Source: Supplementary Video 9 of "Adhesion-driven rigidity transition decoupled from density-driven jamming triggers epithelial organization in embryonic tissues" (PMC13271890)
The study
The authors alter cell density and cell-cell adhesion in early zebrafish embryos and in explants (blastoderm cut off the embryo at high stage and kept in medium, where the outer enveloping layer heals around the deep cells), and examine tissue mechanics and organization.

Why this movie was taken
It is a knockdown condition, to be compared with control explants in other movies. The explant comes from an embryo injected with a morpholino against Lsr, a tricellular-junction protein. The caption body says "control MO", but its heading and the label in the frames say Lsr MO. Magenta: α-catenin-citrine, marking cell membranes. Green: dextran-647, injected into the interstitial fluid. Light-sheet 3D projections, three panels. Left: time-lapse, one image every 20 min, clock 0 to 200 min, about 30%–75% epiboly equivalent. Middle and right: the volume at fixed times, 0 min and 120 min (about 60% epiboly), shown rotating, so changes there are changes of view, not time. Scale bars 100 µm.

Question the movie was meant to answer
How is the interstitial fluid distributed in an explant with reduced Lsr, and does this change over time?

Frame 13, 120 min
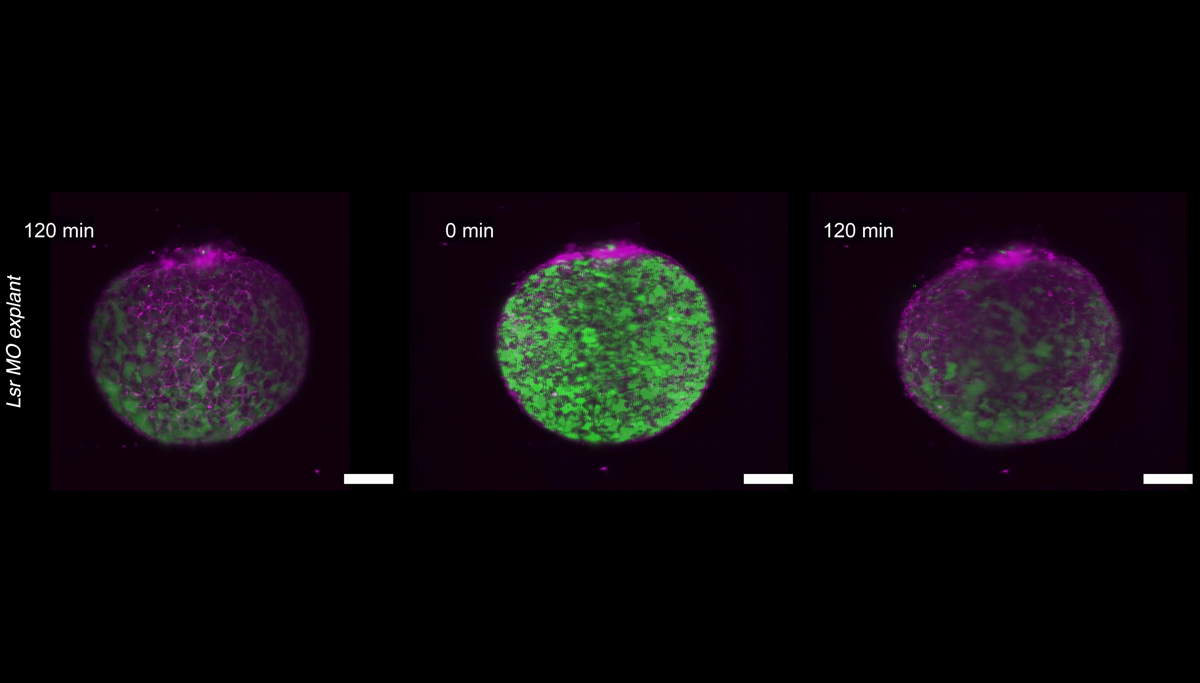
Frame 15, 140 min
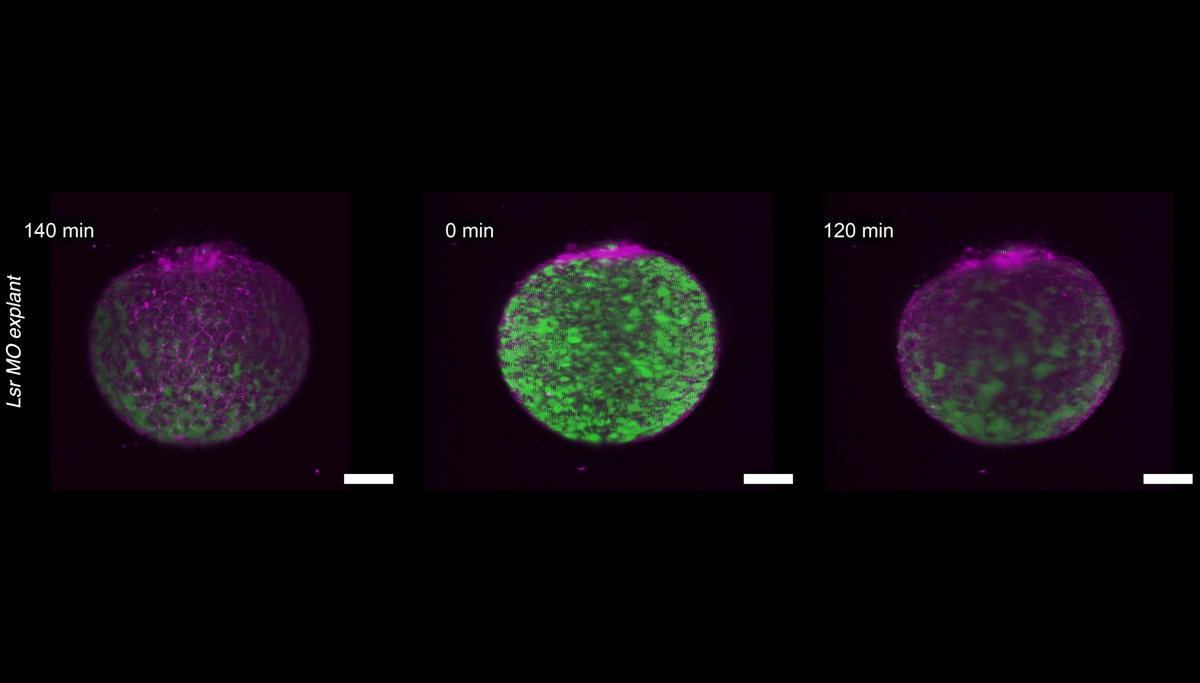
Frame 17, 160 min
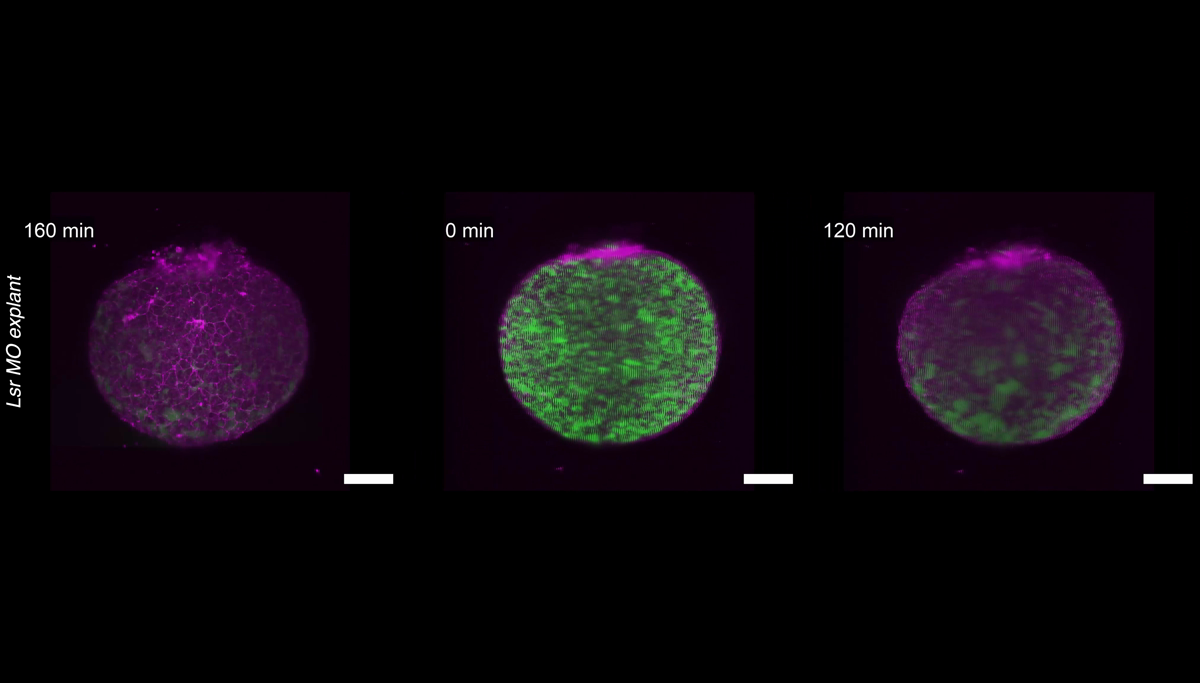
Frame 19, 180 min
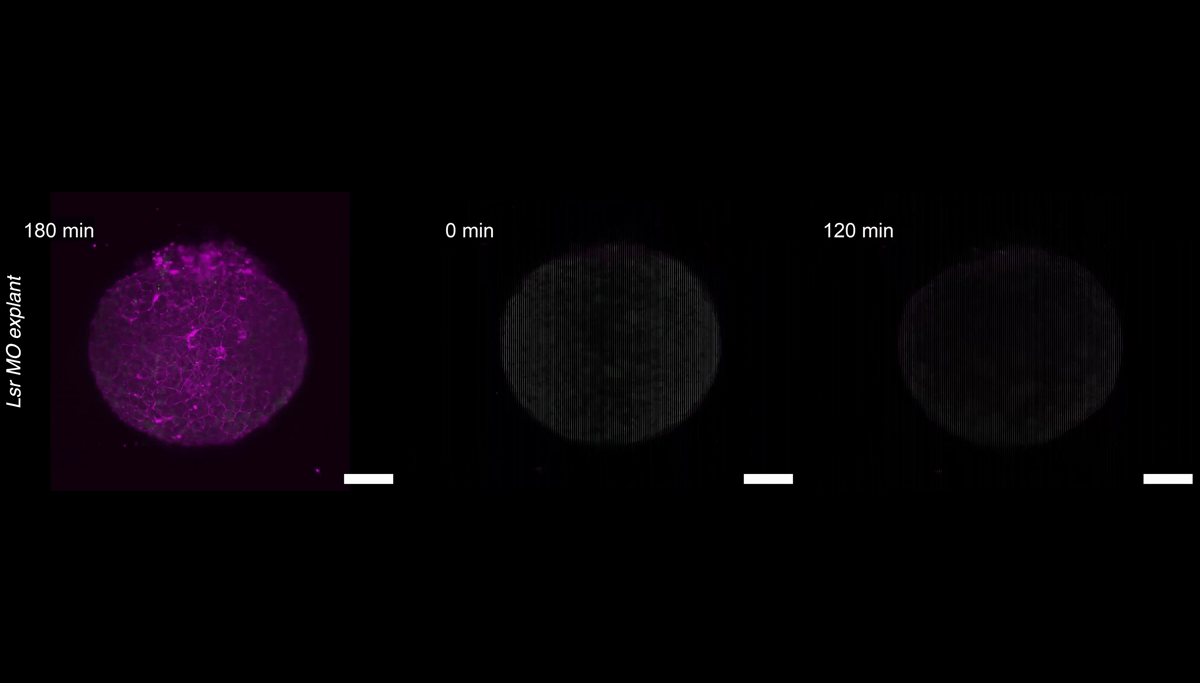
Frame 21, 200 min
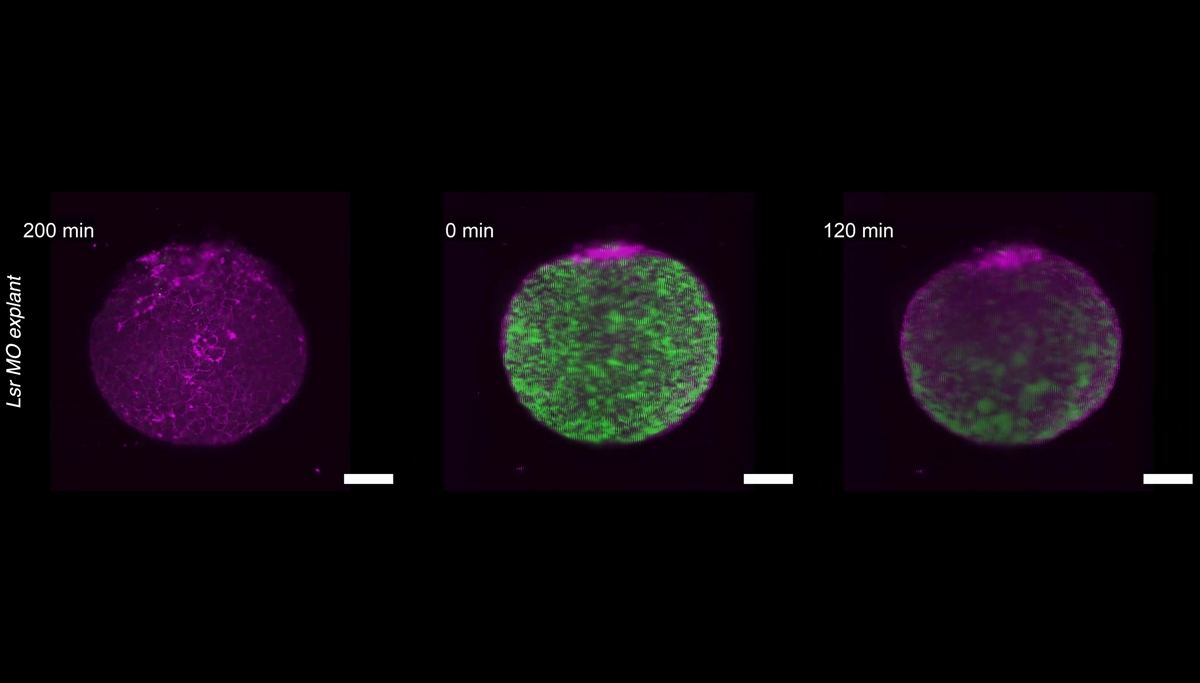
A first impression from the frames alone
Interstitial tracer is lost abruptly after 140 min while the explant keeps its size. Seen: dextran falls slowly up to 140 min, then by about 44% in each of the next two 20 min steps, to about 7% of its start by 200 min. The outline stays within about 3% of its first area, and a dextran-bright surface speck does not fade to match over 140-160 min. The control-morpholino explant loses only about a tenth per step at these times. Known: angulin-1 recruits tricellulin and helps seal tricellular corners in other epithelia. Inference: the enveloping layer passes from slow leak to barrier failure, and small solutes exchange with the medium without bulk collapse. Loss of tracer without loss of volume would mean the barrier's permeability to solutes fails separately from the tissue's ability to hold its shape. Uptake, bleaching or a change in acquisition remain alternatives.

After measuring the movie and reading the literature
Tricellular-junction knockdown explants lose tracer late
In the one filmed Lsr-depleted fish explant, the dye marking fluid between cells nearly halves in each of two 20-minute steps after 140 minutes while the outline hardly changes; the one filmed Marveld2a-depleted explant also empties late, and the one control explant filmed as long keeps a dye-filled cavity.

Barrier failure could not be tested here: there is no external tracer, depth data, raw intensity or enveloping-layer rescue, and each condition is one explant. What follows is a timing result with an inferred cause.

The explant is a ball of deep cells in interstitial fluid, wrapped by the enveloping layer. The fluid carries 10 kDa dextran. In the Lsr explant (1 of 1) mean dextran drops from 35.8 at 140 min to 19.7, 11.0 and 7.3, ratios 0.55, 0.56 and 0.67, while the control explant (1 of 1) gives 0.89, 0.89 and 0.92. The 140-160 break survives an added display offset, although the exact percentages do not. Outline area falls 1.5% in that step. Two parts of the first report fail: the first 40 min also lose tracer fast, and late loss is even across the tissue rather than concentrated opposite the pole.

The Marveld2a explant, the only other tricellular-junction knockdown filmed, also breaks late, more weakly (0.81, 0.67, 0.79). Its three measured lumen regions form and dim at different times, the main one from 125 to 49 between 160 and 180 min, when 9 matched compact spots keep a median ratio of 1.00. That argues against a global intensity change in that movie. It does not settle the Lsr movie, where most of the brightest spots dim as well and matched spots are selected survivors.

Escape or dilution through the outer layer is the best reading, by open junctions, local rupture or a reopened wound. I looked for surface damage and the result went against a specific link: alpha-catenin clumps rise from 5 to 20 in the Lsr explant, but the control has 18 to 27 at the same times and keeps its tracer, while Marveld2a has almost none; the Lsr wound plug shrinks mainly before the break. The claim that permeability fails separately from shape-holding is therefore neither shown nor excluded. A steady outline suggests that fluid is replaced, since wild-type explants hold roughly a fifth to a quarter fluid, but this explant's fluid was not measured.

The paper does not report the late loss. Fig. 5b stops at 120 min and Fig. 5c scores lumens; Fig. 4h shows earlier morphant embryos still holding labelled fluid. It does report leakage in MZpky mutants, and LSR loss raises 4 kDa dextran permeability in one mammalian line. This is a new case of a known kind, of interest mainly as a possible confound for the lumen phenotype.

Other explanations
Probabilities are for the main cause in the Lsr explant; several may act together.
1. Local EVL rupture, wound reopening or decline of a sick, illuminated morphant (about 30%, one of the routes inside the best explanation). For: plug dispersed, rosette at 200 min; blurred lower-left edge in Marveld2a at 200 min; Marveld2a outline falls 42,317 to 40,900 px from 140 to 200. Against: no hole resolved; loss is even; clump counts do not separate knockdown from control; plug loss precedes the break.
2. Laser or display change (about 15%). For: fairly uniform ratios (IQR 0.42-0.57), the 140 and 160 pool patterns still correlate at 0.77, no far-red standard, and brightest Lsr spots mostly dim too. Against: the second knockdown movie empties pool by pool; alpha-catenin does not fall, but that is another channel.
3. Uptake, or redistribution into depth or fine gaps (about 15%). For: bright puncta at 180-200 min. Against: they hold little of the signal, compact spots drop from 84 to 12 at 160-180, and no new pool appears.
4. Bleaching (about 5%). For: contributes to the steady fall. Against: acceleration at unchanged 20 min sampling; control loses 8-11% per step.
5. Black-level clipping (contributor, not the cause): inflates percentages, does not remove the 140-160 break.
Remaining about 5%: other.

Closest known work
PMC8346120 (opened at search passages) is nearest on mechanism: angulin-1/LSR knockout raises 4 kDa dextran permeability in HT-29/B6 cells, while in MDCK C7 only one clone under an osmotic gradient rose; it cites angulin-1 knockdown in Eph4 cells raising permeability from 332 Da to 40 kDa and tricellulin sealing to 10 kDa. Same: molecules and tracer size. Differs: mammalian monolayers at steady state.
PMC13271890 (source, opened) is nearest on system: MZpky embryos leak interstitial fluid through a disrupted EVL. Differs: a mutant, not timed, not a morphant explant.
PMC2700972 (EpCAM and EVL integrity) and PMC6801678 (tricellulin cleavage in apoptotic extrusion): search openings only, not opened.
Left as new: the late timing in two tricellular-junction knockdown explants, and lumens that form and then lose tracer in the Marveld2a one. My searches found no paper on Lsr or Marveld2a and EVL barrier in zebrafish explants; that is a limited search.

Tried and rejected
Offset test for clipping: 140-160 break survives, percentages do not. Saturation: absent late. Regional loss: nearly even, 'opposite half' dropped. Plume: none, uninformative. Single speck as standard: unusable; many-spot matching: selection-biased. Surface clumps and plug as evidence of EVL failure: came out against a specific link, because control has as many clumps and Marveld2a almost none; my earlier use of them is withdrawn. Cell-size texture as a test of EVL loss or swelling: 160, 156, 181, 172 px at 140-200 with similar drift in control, inconclusive. Relative-threshold pool areas: largest Marveld2a pool 5,398, 4,230, 1,476, 847 px at 140-200 while control grows 12,084 to 13,267; Lsr 4,671, 1,160, 981, 1,092, supportive but depends on each frame's median. Compression rectangle at 160 min adds about 1 level.

